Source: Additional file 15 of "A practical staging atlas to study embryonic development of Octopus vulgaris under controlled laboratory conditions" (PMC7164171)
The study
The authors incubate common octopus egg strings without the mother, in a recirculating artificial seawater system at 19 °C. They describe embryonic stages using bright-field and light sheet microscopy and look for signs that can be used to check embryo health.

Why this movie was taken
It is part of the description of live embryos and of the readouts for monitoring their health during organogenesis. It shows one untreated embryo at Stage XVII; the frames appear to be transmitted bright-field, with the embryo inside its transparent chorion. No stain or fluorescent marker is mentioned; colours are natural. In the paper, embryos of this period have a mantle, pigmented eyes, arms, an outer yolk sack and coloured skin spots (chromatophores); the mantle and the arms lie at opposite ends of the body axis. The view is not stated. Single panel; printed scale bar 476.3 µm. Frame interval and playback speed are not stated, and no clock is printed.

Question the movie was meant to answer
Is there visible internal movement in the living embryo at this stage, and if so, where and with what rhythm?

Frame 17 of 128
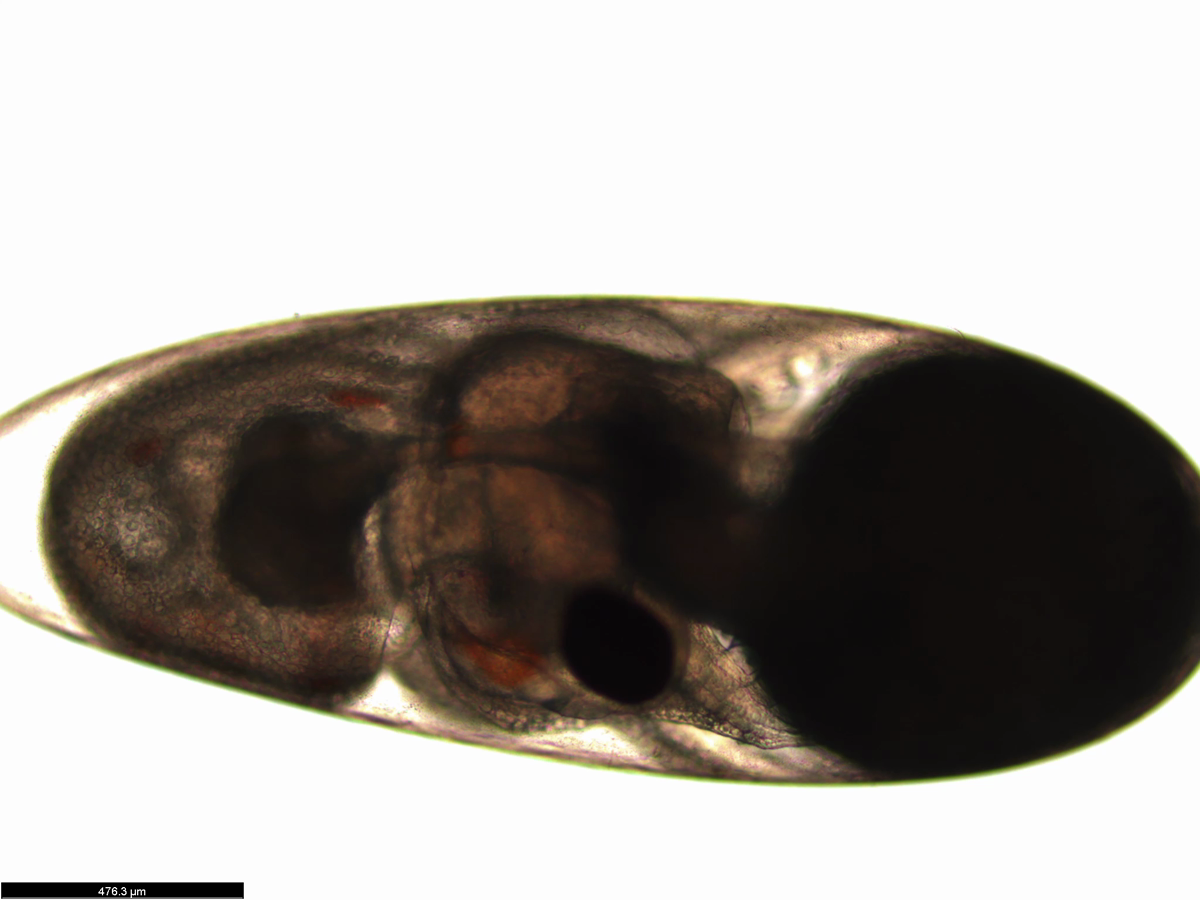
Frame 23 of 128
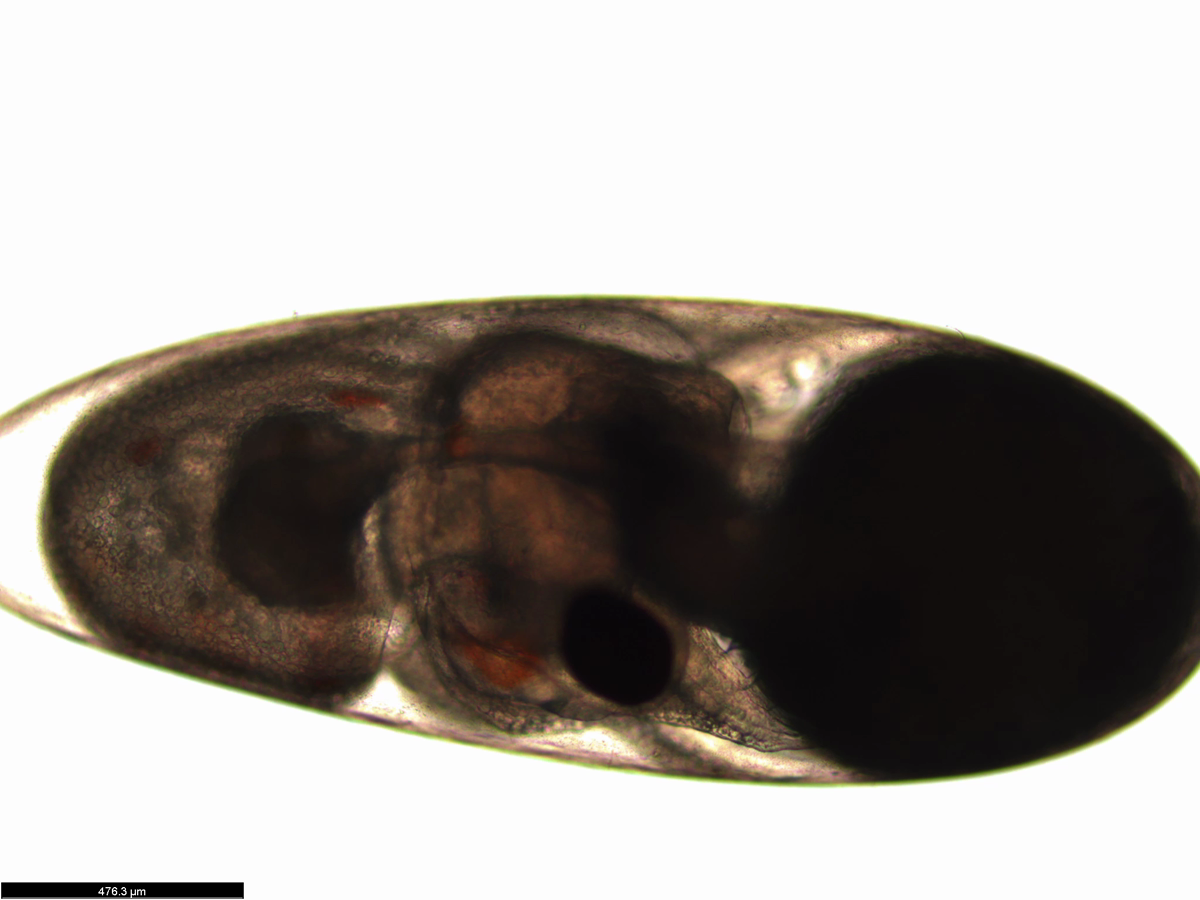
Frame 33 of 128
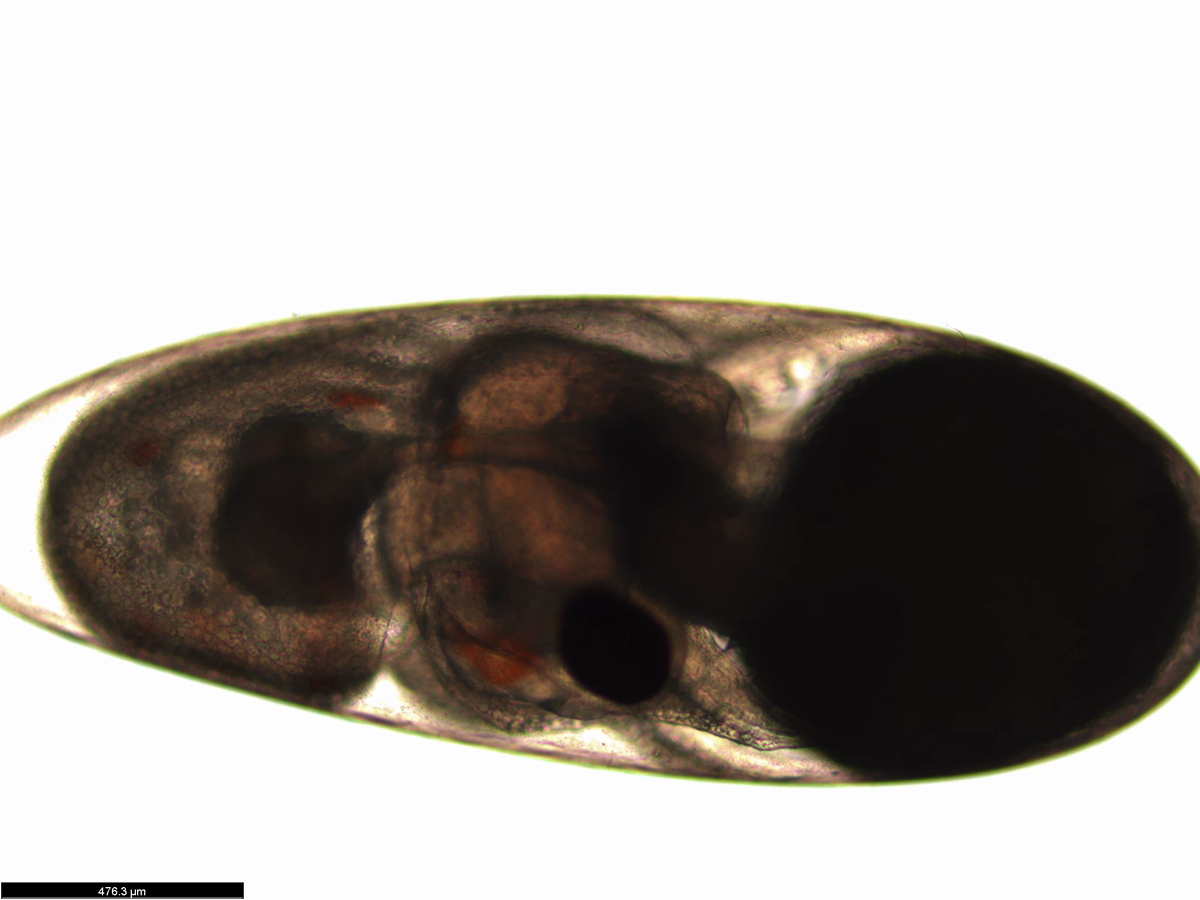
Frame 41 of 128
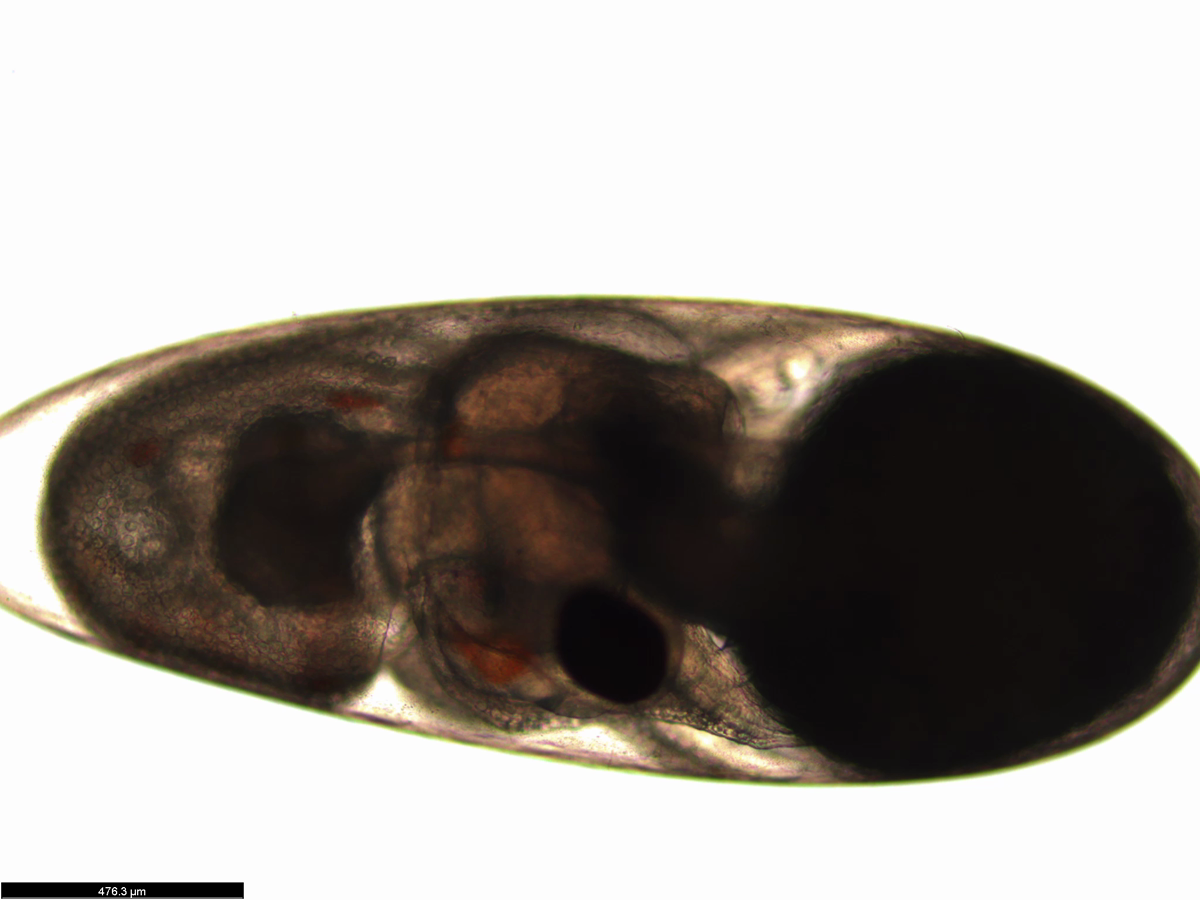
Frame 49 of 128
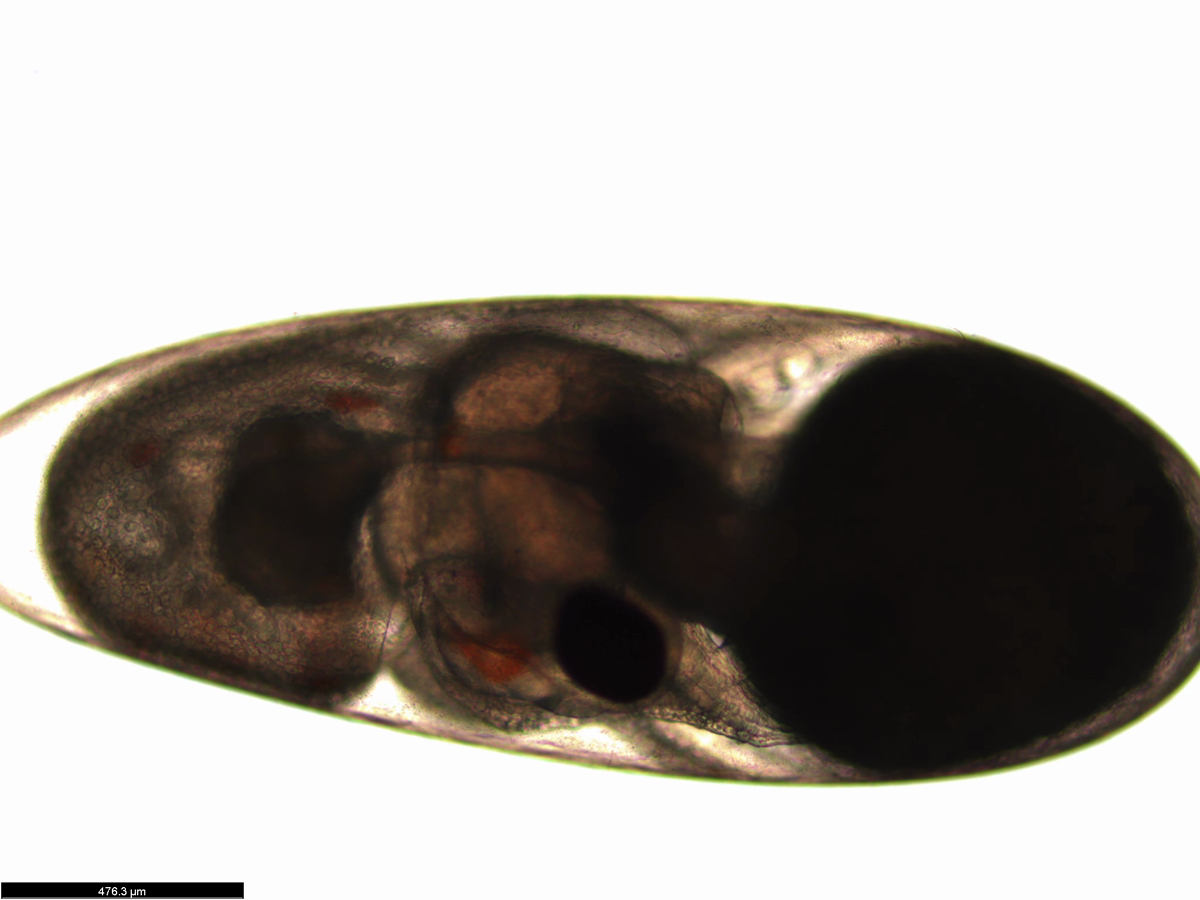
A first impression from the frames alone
The presumed heartbeat slows and quickens in step with the slow yolk cycle. Seen: the chamber fills 25 times. Spacing is about 4.4-4.8 frames around 12-31, 65-84 and 112-127, but about 6.3 frames around 42-54 and 94-107. The slow stretches fall where the yolk leaves its headward pause and withdraws from the eye-side flank, and they recur about one yolk cycle apart. The fast stretches coincide largely with closure of the eye-side band. Established: in cephalopod embryos the outer yolk sac is a blood space as well as a food store, and contractions of its envelope help circulate blood. Inference: the slow motor may modulate the fast one. The sac could draw blood away from the embryo while its sinus fills and return it as the sinus empties, changing cardiac filling. A shared nervous or pacemaker signal is the main alternative. Confidence is high that the modulation is in the file, low on the cause. Only two slow episodes were recorded and frame timing is unknown.

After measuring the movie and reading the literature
Octopus embryo heartbeat slows with each yolk-sac wave
In the one living octopus embryo filmed with a beating heart, the heart slowed by about a quarter at the same point of both yolk-sac cycles in which that point was filmed, but what links the two rhythms was not tested.

Not tested first: nothing in these files can show cause, and only one embryo with a beating heart was filmed alive. The two other live movies are Stage XI, before the heart beats.

Octopus embryos use two pumps: slow waves of the muscular yolk-sac envelope, then the hearts. The paper says the waves fade around Stage XVI. This Stage XVII movie shows both at once.

The first reader's observation holds. The pale mantle chamber fills 25 times, timed alike by three methods and three colour channels. Intervals stretch smoothly from 4.76 to 6.29 frames and back, peaking at frames 47.5 and 99.7: two of two filmed slow episodes fall at the same sac phase, as the eye-side band is tightest, just before the yolk withdraws there. The series repeats at 54 frames, the sac at 53-57. The second half of the claim is weaker: the eye-side band is closed in slow as well as fast stretches.

Uneven frame timing was the reader's refuter. A stretched recording must stretch every part of the beat. The emptying limb does not stretch (1.04, 0.97-1.18), though the same test recovers an artificial 1.34-fold stretch. A speck drifting in the bath gives similar speeds during 4.9- and 6.3-frame beats. Evidence the other way: total dark and bright times lengthen together (1.34 and 1.30), and the speck's own speed varies on a similar cycle, correlating with beat rate at 0.50. Re-timed by the speck, 87% of the modulation remains, but its peak shifts about six frames earlier. I therefore trust the modulation more than its exact phase.

Refilling, unlike emptying, is slower in slow beats (1.66, 1.24-1.78; five beats). The chamber's dark level falls while nearby mantle brightens, and the mantle tip sits about 5 um farther out. That fits a cyclic shift of blood that delays filling, which is inference. A shared nervous or pacemaker signal fits as well. Chance wandering is less likely (AR(2) surrogates 0.85%), but two episodes are few.

The passages read and Figures 1, 5, 7 and 8 report no heart-yolk relation. The nearest opened paper, on Octopus insularis, reports irregular branchial beats and stop-restart of the systemic heart, not a cycle tied to the yolk sac. Older embryology was not accessible. A timestamped recording of several embryos would decide it.

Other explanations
1) Uneven frame intervals, about 6%. Against: emptying limb unstretched with a working positive control; the speck drifts alike at frames 97 and 67 (2.92 v 2.89 px/frame) when beats are 6.31 v 4.87, and at 62 v 86 beats are alike (5.08 v 4.98) while drift is 2.68 v 3.53. For: dark and bright times scale together; speck speed itself varies ~30%, fits a 54-frame cycle (R2 0.64) and correlates with beat rate (r 0.50). The speck is an imperfect clock; timestamps are needed. 2) Shape or optical change moving the apparent peak, about 4%: it cannot add ~1.5 frames to several successive intervals; chorion edge sd 0.06-0.16 px. 3) Codec keyframes every 5 frames, under 1%: beats leave that grid. 4) Shared nervous or pacemaker drive of sac, mantle and heart, about 30%: equally consistent. 5) Coincidental heart-rate wandering of similar period, about 10%: only two slow episodes. 6) Heart driving the sac, about 10%: ~10 beats per wave, but the lock is inexact. These are judgements.

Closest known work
PMC6899024 (opened, passages read), Octopus insularis, is nearest. Same: live octopus embryo hearts with uneven rhythm; one branchial heart irregular at Stage XV, ~1 beat per 2 s; the systemic heart at XVIII stops and restarts by itself or after a whole-body contraction. Differs, and so left as new: a smooth, repeating slowing of the beat in phase with the yolk-sac wave. PMC7164171 (source, opened): heartbeat and yolk waves described separately. PMC5183607 (opening only, isolated adult heart under anaesthetics): not this. Ten searches gave no match. Older embryology (Boletzky, Naef) and Wells' adult heart work were not accessible, so novelty is limited to openly searchable papers.

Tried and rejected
My first draft said slow beats mainly lengthen the dark phase; direct measurement shows dark and bright lengthen alike (1.34 v 1.30), so that is withdrawn and replaced by slower refill with unchanged emptying. Rejected: codec keyframes, duplicate frames, background change; chorion movement; single-channel artefact, with eye and head control regions fluctuating only 0.15-0.18 (though the head region carries a weak 4.9-frame rhythm); looped footage. Yolk right-edge tracking failed at the frame border. Exact 10:1 locking not claimed: sac lag 53-57 v ten beats 52.4-53.0.

